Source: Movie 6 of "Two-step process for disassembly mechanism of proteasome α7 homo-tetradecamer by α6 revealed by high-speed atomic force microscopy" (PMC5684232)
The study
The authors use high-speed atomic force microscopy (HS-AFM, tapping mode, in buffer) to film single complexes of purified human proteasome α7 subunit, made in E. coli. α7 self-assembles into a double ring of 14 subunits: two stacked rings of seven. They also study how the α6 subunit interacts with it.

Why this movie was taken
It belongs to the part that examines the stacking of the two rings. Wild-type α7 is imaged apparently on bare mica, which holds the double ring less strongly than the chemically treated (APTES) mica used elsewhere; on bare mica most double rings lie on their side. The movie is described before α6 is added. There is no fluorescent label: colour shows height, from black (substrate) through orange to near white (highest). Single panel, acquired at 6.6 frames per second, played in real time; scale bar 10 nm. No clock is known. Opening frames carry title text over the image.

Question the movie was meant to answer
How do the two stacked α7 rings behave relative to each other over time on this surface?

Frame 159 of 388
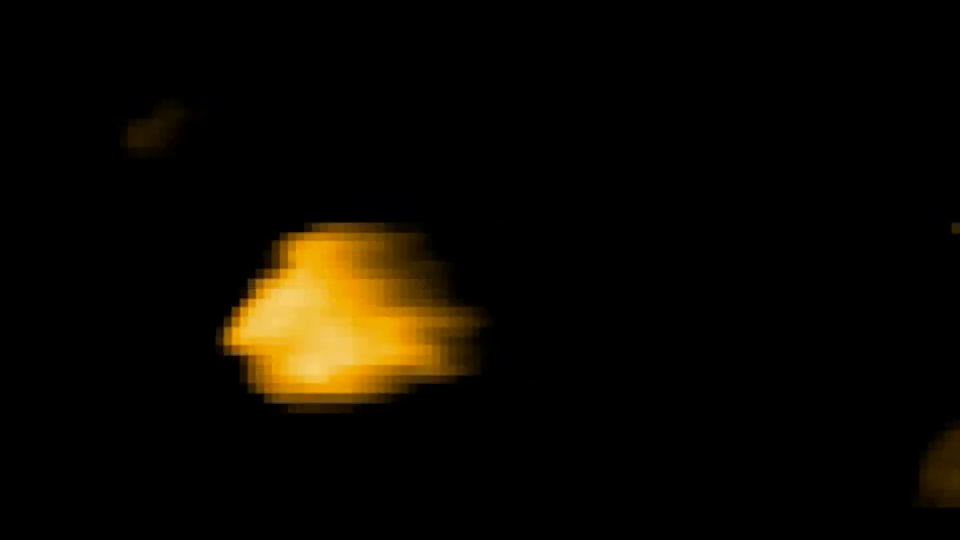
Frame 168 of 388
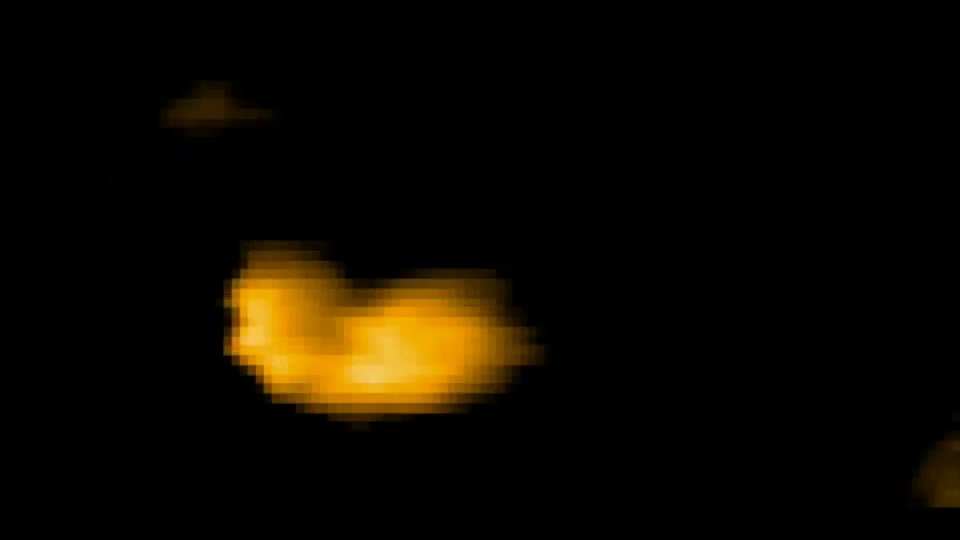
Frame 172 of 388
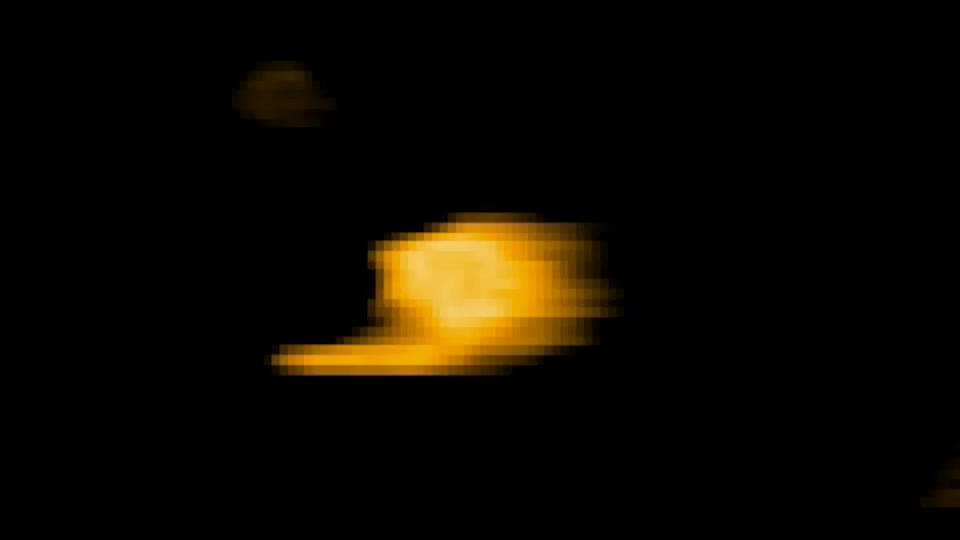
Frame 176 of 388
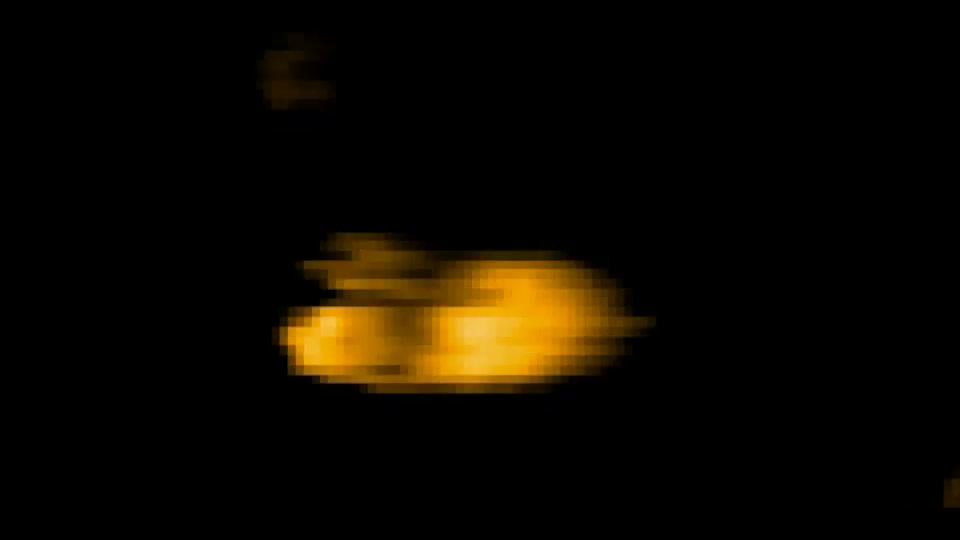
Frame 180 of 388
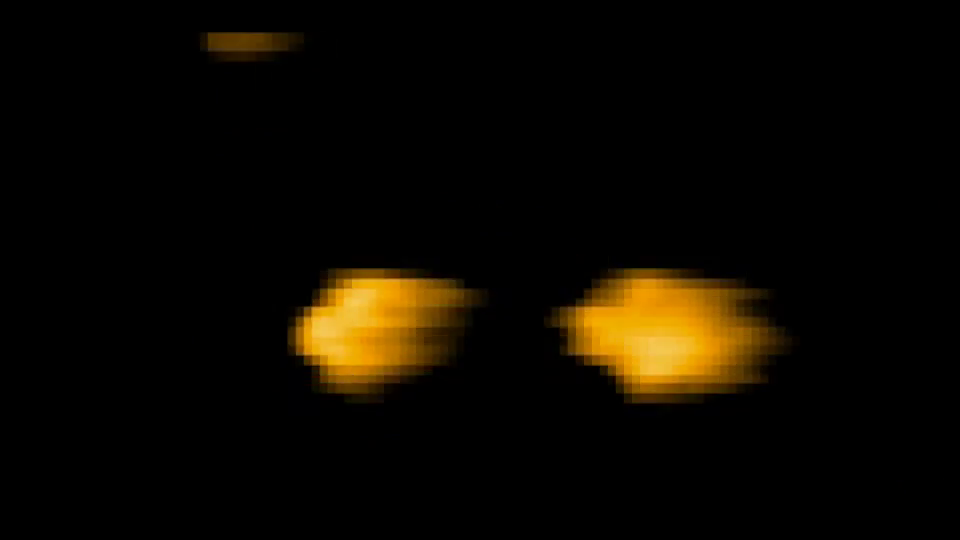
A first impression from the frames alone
The interface opens from one edge like a hinge before it breaks. Seen: two ridges swing into a V with a joined base (166 to 168), followed after one compact view by a wider opening still bridged on one side (176). Inference: ring-ring contacts fail sequentially around the ring rather than all at once. A half-open state would expose interface on one side and could be the form that α6 attacks. No α6 is present here, so that role is a guess.

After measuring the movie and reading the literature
Stacked protein rings gape like a clam
In one filmed event, two stacked proteasome rings are seen splayed into a V joined at one edge shortly before they come apart, a clam-like shape that the paper's own figures show and that later cryo-EM work described.

First, the limits. The filmed sequence is one separation of one molecule. Which contacts fail first, whether the tip drives it, and whether α6 prefers a hinged pair could not be tested here.

The subunit α7 stacks into two rings that, on bare mica, lie on their side. The first reader saw the pair open as a V, close, open more widely with a bridge on one side, then break. The frames hold just four AFM scans. One (168) is a convincing V: its outline is notched 3.7 nm on one side and 0.2 nm on the other, while 57 compact scans never exceed 2.0 nm at that display level. Nine of its scan lines each contain two peaks and a valley, which fills toward the joined base. The scan before (163) is weaker, scan 172 is smeared by motion rather than plainly closed, and the bridge in 176 is faint. Lobe distance grows from 5 to 9, 12 and 22 nm.

The refuting test was run. A closed, gate-filled sphere pair at any tilt reaches 2.2 nm. An earlier model with an open hole reached 4.9 nm, but the paper's images show a closed face. Slid or evenly gapped pairs are notched on both sides. A pair splayed by 40 degrees gives one-sided notches of 2.6-7.3 nm in most settings, though wide V's sometimes split and escape the measure. Motion during the scan imitates both features in 7 of 2000 composites.

The shape recurs unevenly: 162 of 232 scans in Movie 7, 109 of 361 in Movie 9 and 5 of 70 in Movie 5, where two-sided gaps (29) dominate; cross-linked rings show 0 of 289. Counts depend on display level: Movie 7 drops to 15 at the highest.

The source paper reports wobble, a transient cleft, dissociation with rejoining and α6 entering the cleft, and blames the tip for complete dissociation. It does not name a hinge, but Fig. 3a, 3c and S3a show tilted and V-shaped pairs. A 2021 cryo-EM study of the same complex named the state: 5% of particles open like a cooked clam, about 40 degrees, held at one end, with the same suggested help to α4 or α6.

So the state and its proposed role are already known. What may be new is one time-resolved case of a clam-open pair parting and rejoining. Many separations at varied tapping force would decide whether the clam is the breaking path.

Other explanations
1. Closed rigid pair, rolled (about 4%). Fails the gate-filled model. Against me: a first model with an open central hole reached 4.9 nm. The paper's end-on closed-face image and simulation show no large hole, and its side-view simulation is a barrel (Fig. 1b, e, f), so the filled model is the better one. My model uses spheres, not the crystal structure.
2. Motion during the scan (about 8% for 168, higher for 163; likely in 172, 176, 185). Random cut-and-shift of compact scans reaches 168's notch in 13% of trials, but notch of at least 3.5 nm plus at least 7 split lines in 7 of 2000.
3. Even gap or slide rather than hinge (about 5% for 168's shape). Simulated notches appear on both sides. As the main breaking route, with the V a side excursion, about 40%: Movie 5 is mostly two-sided (29 against 5) and cryo-EM finds 62% dislocated, 5% open.
4. Tip helps push the rings open (about 45%; not exclusive with the hinge). Not testable here: force is fixed. The authors invoke the tip for full dissociation but argue against it for wobbling, seen in two orientations.

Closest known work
PMC8123668 (opened), nearest: cryo-EM of the same α7 tetradecamer in solution. An "open" class (5%) looks like a cooked clam, about 40 degrees, held by two α7 subunits at one end; it proposes symmetric, then dislocated, then open, and that the fluctuation helps α4 or α6 enter. Same state, nearly the same proposed role. Left as new: one time-resolved pair that goes from V to complete separation and back.
PMC5684232 (source, opened): cleft, wobble, dissociation; one-sided opening pictured, not named.
PMC4677347 (opened in part): crystal structure, α6-driven disassembly, no ring exchange in 14 h without α6; no hinge in the passages read.
PMC6539845 (search abstract only): α4 also disrupts the double ring.

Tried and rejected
Lobe-axis angle: gives 0-75 degrees on compact scans.
First rigid sphere model with an open hole: false notches to 4.9 nm; replaced.
Splay run in a check: rotation sign wrong (rings pushed into each other, notch under 1.2 nm); discarded and repeated correctly in a check. Slide and gap runs of a check stand.
Frame-by-frame kinetics: frames are repeats.
Notch direction at high levels: unreliable when the notch passes the centroid.
Notch counts change with level: in Movie 6, 3-4 of 65 scans are one-sided and include borderline compact scan 129 and smeared scan 172; Movie 7 falls from 174 to 15; fractional-level counts differ too (173 of 232). The display level was chosen after seeing the movie.
Movies 1-4 (single rings, APTES) not opened.

